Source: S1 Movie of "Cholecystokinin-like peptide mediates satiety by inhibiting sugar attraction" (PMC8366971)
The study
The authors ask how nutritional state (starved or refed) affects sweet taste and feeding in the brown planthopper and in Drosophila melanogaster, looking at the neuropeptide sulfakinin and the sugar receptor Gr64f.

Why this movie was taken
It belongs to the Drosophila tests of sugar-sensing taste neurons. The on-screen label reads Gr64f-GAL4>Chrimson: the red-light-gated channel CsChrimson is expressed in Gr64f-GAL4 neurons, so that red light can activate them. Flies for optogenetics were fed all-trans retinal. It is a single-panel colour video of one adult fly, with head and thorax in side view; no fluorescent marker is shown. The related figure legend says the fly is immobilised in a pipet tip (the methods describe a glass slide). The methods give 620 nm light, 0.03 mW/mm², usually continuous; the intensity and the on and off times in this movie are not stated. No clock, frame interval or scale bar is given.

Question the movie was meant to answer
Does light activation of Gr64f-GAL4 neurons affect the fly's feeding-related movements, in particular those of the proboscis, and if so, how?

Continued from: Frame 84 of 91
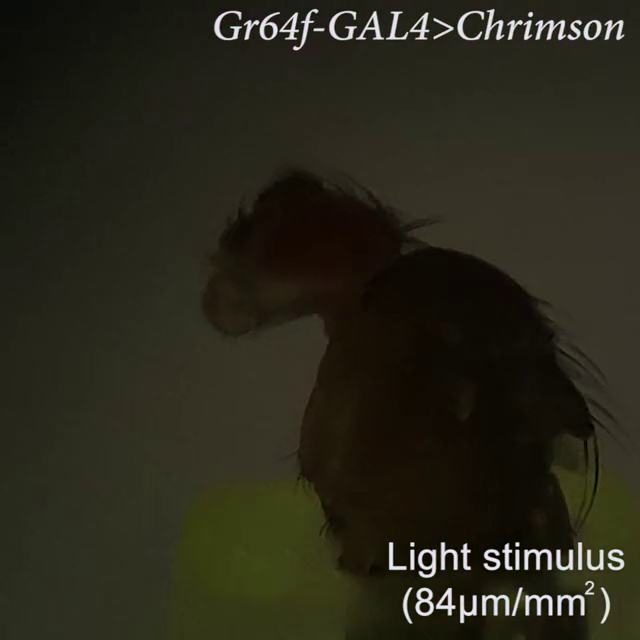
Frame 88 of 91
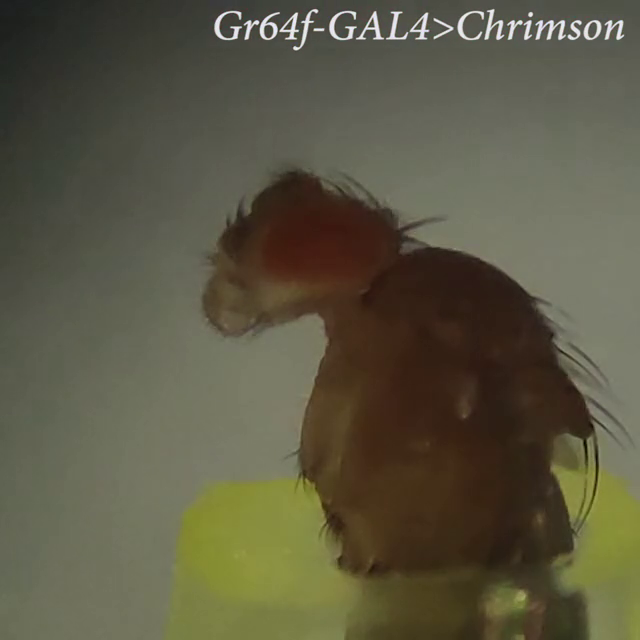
The fly holds its posture with the optogenetic drive removed. The labellum stays a rounded bulb folded against the face, and the head remains forward and lowered over a still thorax. The scene brightens smoothly after the caption goes, most likely because the camera is readjusting to the loss of the light, so I do not read it as a second stimulus.

CsChrimson should now be closed and the Gr64f neurons back near rest, yet neither rostrum nor haustellum moves. This is expected if the proboscis had already folded while the light was on, so it says little about residual sweet drive. The lack of any head movement at light-off also gives no sign that the forward head posture needed ongoing Gr64f drive. The test is short, though: the earlier withdrawal took far longer than these few frames, so slow neck relaxation or lingering central activity could still be hidden.

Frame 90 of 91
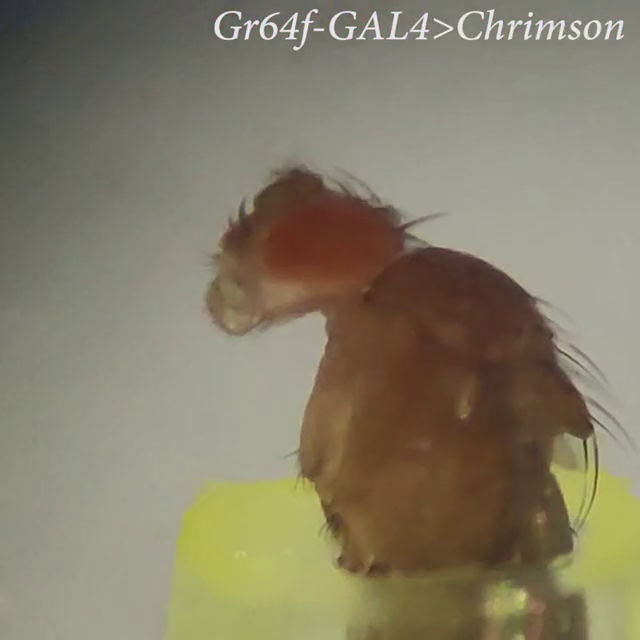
The fly stays quiet after losing its optogenetic drive, with no new extension and no separate folding of the proboscis. The labellum remains a rounded bulb against the face. It shifts very slightly toward the body, together with the front of the head, while the thorax stays still. This could be early relaxation of the neck muscles, and it is not a proboscis retraction. The image keeps brightening as the camera readjusts, so the clearer face and thorax are not a biological change.

Because the labellum already lies about where it did before the light, its stillness relative to the head simply means that the proboscis stays stowed. It does not test whether Gr64f neurons or their targets are still active.

Overall, in this fly, light was followed within a few frames by proboscis extension, which faded while the light stayed on. This fits Gr64f neuron activation triggering, but not sustaining, the extension. Without a no-retinal control or a second light pulse, neither the cause nor the step that faded is settled.

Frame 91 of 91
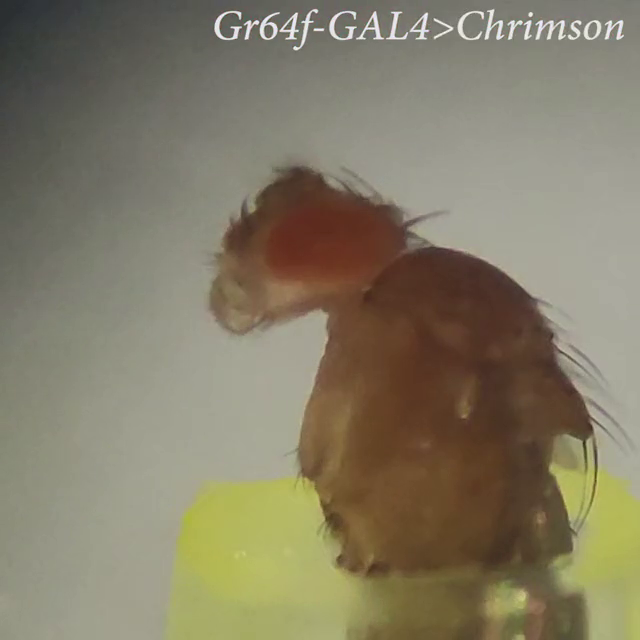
The fly ends the recording at rest, with its head starting to ease back. The bristles on the front and top of the head move slightly back and up, the eye and the labellum go with them, and the thorax stays still. The labellum keeps its place on the face, so this is neck movement rather than folding of the proboscis. It continues the small shift of my last note, and the head still sits well forward of its starting position.

Slow relaxation of neck muscles after light-off would fit, and so would ordinary postural drift, since the head also shifted a little before any light. A few frames cannot decide between them.

Aligned on the head, the labellum lies about where it did in the first frame, so the proboscis has returned to its resting pose. The thorax also remains slightly forward, so posture has not fully reset. The main result stands: extension followed light onset quickly and faded before the light ended.

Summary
In *Drosophila*, Gr64f-expressing sweet neurons excite circuits in the subesophageal zone, whose motor neurons unfold the proboscis. Here CsChrimson lets light replace sugar. The movie has no clock, so times are frame numbers. The proboscis stayed folded through frame 23; the caption appeared at frame 20, and light reached the fly at frame 21. At frame 24 the rostrum swung out. The haustellum then straightened, and the proboscis was extended and nearly still by frame 28, with no food visible. From about frame 30 the head pushed forward and down, mainly at the neck, with the thorax following by a smaller amount, and reach was greatest at frames 37–38. The proboscis then shortened gradually and was almost back in its resting pose by frame 64, although the light stayed on through frame 83. The head moved forward again at frames 76–83 without a new extension. Light-off at frame 84 brought no immediate change, and the head eased back slightly at frames 88–91. The final labellum lies on the face about where it did in frame 1, but the head and, slightly, the thorax remain forward.

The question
In this fly, light was followed by full proboscis extension, so activating Gr64f-GAL4 neurons probably triggers the feeding reflex without sugar. The quiet baseline (frames 1–20), light onset (21), first movement (24) and long reach (28–38) show this. Frames 40–64 show that continued light did not sustain the extension. The movie answers the question partly: the response and its timing are clear, but the cause is not isolated. There is one fly and one pulse, with no no-retinal or GAL4-only control, and no neural recording. It shows no swallowing, cannot confirm labellar spreading, and says nothing about starvation or sulfakinin.

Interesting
1. The proboscis withdrew under continued light (frames 40–64) and did not extend again. In other work, Chrimson activation of Gr5a sweet neurons gave repeated complete extensions, whereas constant MN9 activation held the proboscis displaced (PMC5315463). Withdrawal may therefore arise upstream of the motor neurons, through channel desensitisation, depolarisation block, or adaptation or active retraction in central circuits. I am confident of the withdrawal, but not its cause. Recording from labellar taste hairs during light, imaging calcium in MN9, and comparing pulsed with steady light would help separate these.

2. The head leaned forward only after the proboscis was out, with a smaller, later thorax movement, and later moved forward without an extension (frames 76–83). Flies can move the head toward sucrose with the rostrum and haustellum joints glued (PMC7316511), so sweet input may recruit a wider reaching programme, perhaps through leg neurons. Struggle or bracing is possible, and the head also shifted slightly before any light. My confidence is low to moderate. Restricting light to labellum or legs, with no-retinal controls, would test this.

3. The rostrum moved before the haustellum fully straightened (frames 24–28), matching the order seen with sugar (PMC5315463). In other work, silencing MN4 nearly abolished haustellum extension, but silencing MN9 blocked both joints (PMC7316511), so neural recruitment and mechanical linkage may both contribute. The order is fairly clear; their shares here are uncertain. High-speed video of this light response with MN4 silenced would help.

